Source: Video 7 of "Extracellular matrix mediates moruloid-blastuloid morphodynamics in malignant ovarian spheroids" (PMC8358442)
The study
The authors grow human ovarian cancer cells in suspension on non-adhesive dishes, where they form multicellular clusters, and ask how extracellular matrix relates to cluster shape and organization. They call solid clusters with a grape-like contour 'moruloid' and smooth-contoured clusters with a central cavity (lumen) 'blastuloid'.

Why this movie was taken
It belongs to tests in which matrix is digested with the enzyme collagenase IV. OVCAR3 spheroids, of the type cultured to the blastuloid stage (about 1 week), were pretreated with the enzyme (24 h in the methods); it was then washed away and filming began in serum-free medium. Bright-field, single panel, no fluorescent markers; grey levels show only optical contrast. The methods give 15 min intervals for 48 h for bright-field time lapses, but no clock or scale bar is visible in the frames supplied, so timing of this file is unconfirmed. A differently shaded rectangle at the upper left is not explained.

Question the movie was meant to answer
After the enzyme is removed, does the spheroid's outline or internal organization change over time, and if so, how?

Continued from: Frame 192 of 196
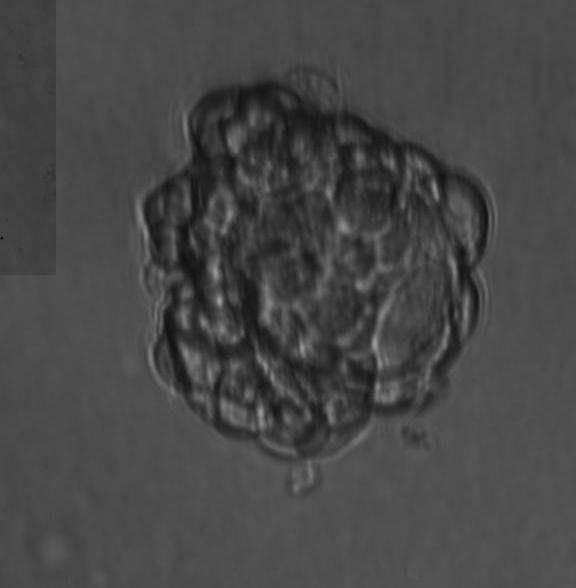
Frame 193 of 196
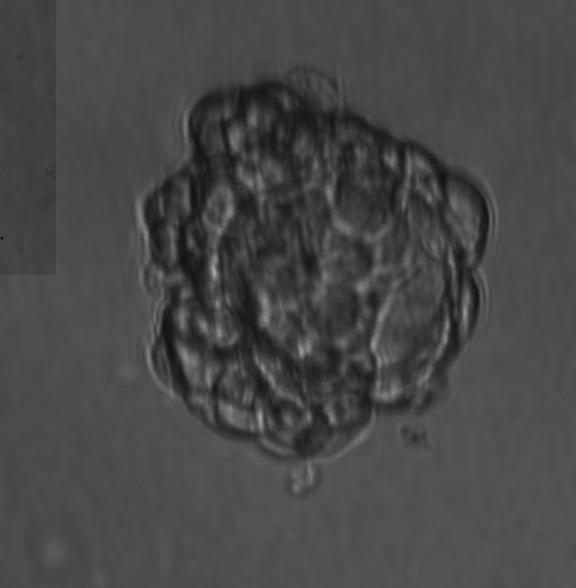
The epithelium keeps its seal across this single frame (about 15 min, if the methods interval applies), and the change is confined to the face-on mosaic. The outer outline, the thick scalloped wall opposite the lobe and the lobe's domes stay essentially in place, so the spheroid neither inflates measurably nor collapses.

Within the mosaic, the large rounded cell below the upper shoulder gains a smoother, more continuous lower border that sits slightly further down. Just beneath it, small crowded profiles give way to a broader one, and dark patches near the centre shift or fade. This fits infolded cells continuing to unfold and spread as fluid re-enters, although a small focus change could produce much of it. The broad cell beside the lobe keeps its sharp curved border, so the rearrangement is local. With the outline unchanged, pressure is probably still too low to stretch the outer domes smooth.

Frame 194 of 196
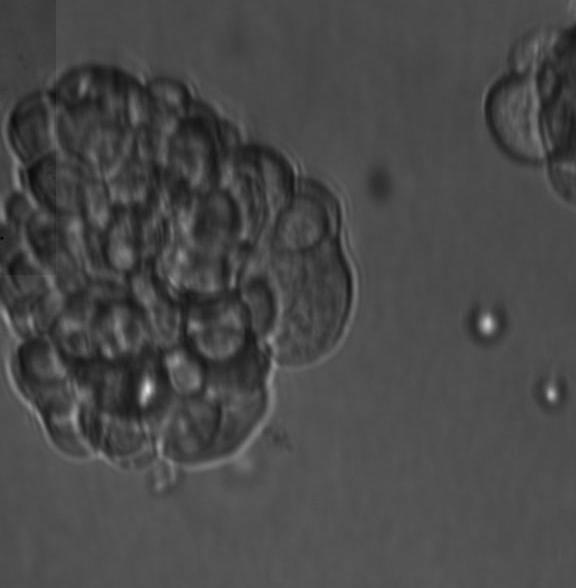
The cells shown here are back in the opening moruloid arrangement, but this is a break in the record, not a biological step. The spheroid, its large pale lobe and the small fragments beside it match the first frame cell for cell once a sideways jump of the view is removed, and a second cluster enters from the side. The match to the preceding frame is lost completely. Interior cells rearranged so much during the opening hours that a cluster could hardly return to the same layout, so this is almost certainly an early time point, taken near the start of filming with the stage slightly displaced.

Read that way, it adds a little about the starting state: the enzyme-treated cells already filled the interior as rounded bodies without a clear lumen, the margin was scalloped all around, and the lobe was already large and smooth. It says nothing about how the partly refilled spheroid of the previous frame continued, and it should not be counted as a new deflation.

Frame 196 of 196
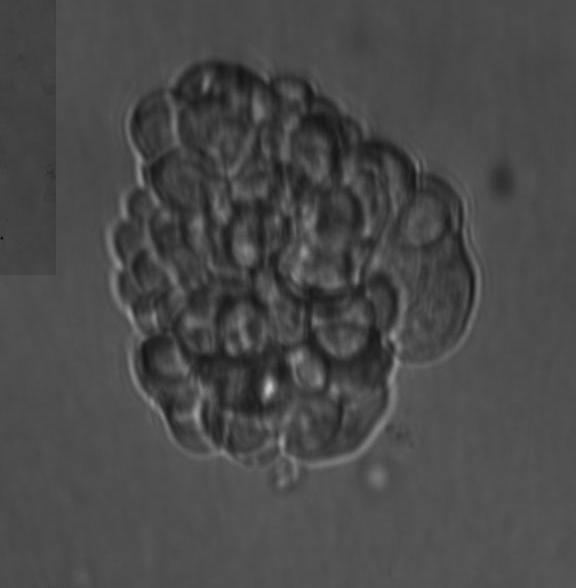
The cells hold the opening moruloid arrangement across these last three frames, and the final one is the first frame of the movie again: every cell, cleft and fragment coincides, with the view back in its original place. The spheroid is therefore neither collapsing nor refilling here. A loose particle below the margin moves outward between frame 194 and its place at the start of the movie, so frames 194 and 195 are separate time points, probably taken just before the first frame, rather than copies of one image. The stillness of the cells across them suggests that the packed, lumen-free state was steady when filming began.

Frame 193, a partly refilled and still scalloped spheroid, is the last state that follows from what came before. Up to there, enzyme-treated cells stayed cohesive and repeatedly reopened a probable lumen, but their smoother outline lasted only while it was inflated. Whether new matrix formed cannot be seen.

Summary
This enzyme-treated OVCAR3 spheroid behaves like a leaky epithelial cyst: cohesive cells seal a probable lumen, fluid entry stretches the wall, and sudden leaks let it recoil. Times assume 15 min per frame. It began moruloid, started to open an inner compartment from about frame 20 (5 h), had nearly enclosed it by frame 35 (8.5 h), and filled it to a plateau by about frame 56. It deflated over frames 67–69 and again at 74 (16.5–18 h), refilled over about 5.5 h, deflated at 103 (25.5 h) and then held, apart from a minor dip at frame 160, for about 16 h. A stepwise collapse at 167–176 (42–44 h) removed 28% of its outline area and nearly closed the lumen, which was reopening by frame 192. Leaks took about one frame to a few; refilling took hours. Ion-driven fluid entry, junction failure and actomyosin recoil are inferred.

Frame 196 is frame 1 repeated, frames 194–195 show the same arrangement with the view displaced, and frame 193 falls at 48 h, the stated filming length. Frames 194–196 are therefore early time points placed at the end, not a fifth collapse.

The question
The movie answers this largely for one spheroid. Both outline and internal organization change after enzyme removal: a packed, scalloped cluster (frame 1) becomes a wall around a probable lumen (frames 35–66), then becomes smoother and closer to blastuloid, most clearly at frames 131–166. This agrees with later work stating that collapsed blastuloids regain lumens once the enzyme is washed away (PMC11949850). The smooth form is not constant: domes and notches return whenever the lumen deflates (67–69, 74, 103, 167–176), and the last secure state, frame 193, is partly refilled and scalloped. Companion movies help. With the enzyme (Video 6), two spheroids lose their lumens and do not reopen them before the film ends. In the OVCAR3 blastuloid movie made without this test (Video 4), a spheroid collapses over three frames and slowly refills. So cycles of collapse and refilling need no enzyme, whereas reopening here is what washing adds. This movie alone has no pre-treatment frame and no matrix marker, so it cannot show that new matrix drove recovery.

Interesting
1. The lumen empties abruptly and refills slowly, at irregular intervals and from different sizes: the second and third collapses began from a clearly smaller lumen than the first. Local junction failure could explain this better than a fixed bursting size. In untreated OVCAR3 blastuloids, lumens take up fluid from outside and lose a preloaded dye on collapse (PMC12590526), so a leak is likely here too; whether the enzyme makes leaks more frequent is unknown. Tests: count collapses in washed and untreated spheroids, and image labelled ZO-1 with dye in the lumen, plus ion-transport or myosin inhibitors.

2. Outer cells flatten during inflation and round up after leaks, while many face-on neighbours persist through most collapses. In untreated blastuloids, wall cells likewise turn columnar on collapse and flat on expansion (PMC12590526). Smoothness may thus depend on pressure, with junctions holding cells in place. I am fairly confident of the coupling, less so of causality. Tests: puncture or reinflate the lumen by micropipette, with and without added basement membrane, while tracking labelled membranes.

3. A wall cell bulged into the compartment at frames 98–100 and was gone from view by 102, just before the frame 103 collapse; a lower cell was also disturbed at 71–73, before the collapse at 74. In MDCK sheets, dividing cells can open small leaks, especially in telophase (PMC11744050). Yet a large round cell broke up at frame 140 with no collapse, and no division was resolved in any case, so confidence is low. Test: image histone and junction reporters in 3D, and ask whether such events precede leaks more often than chance.

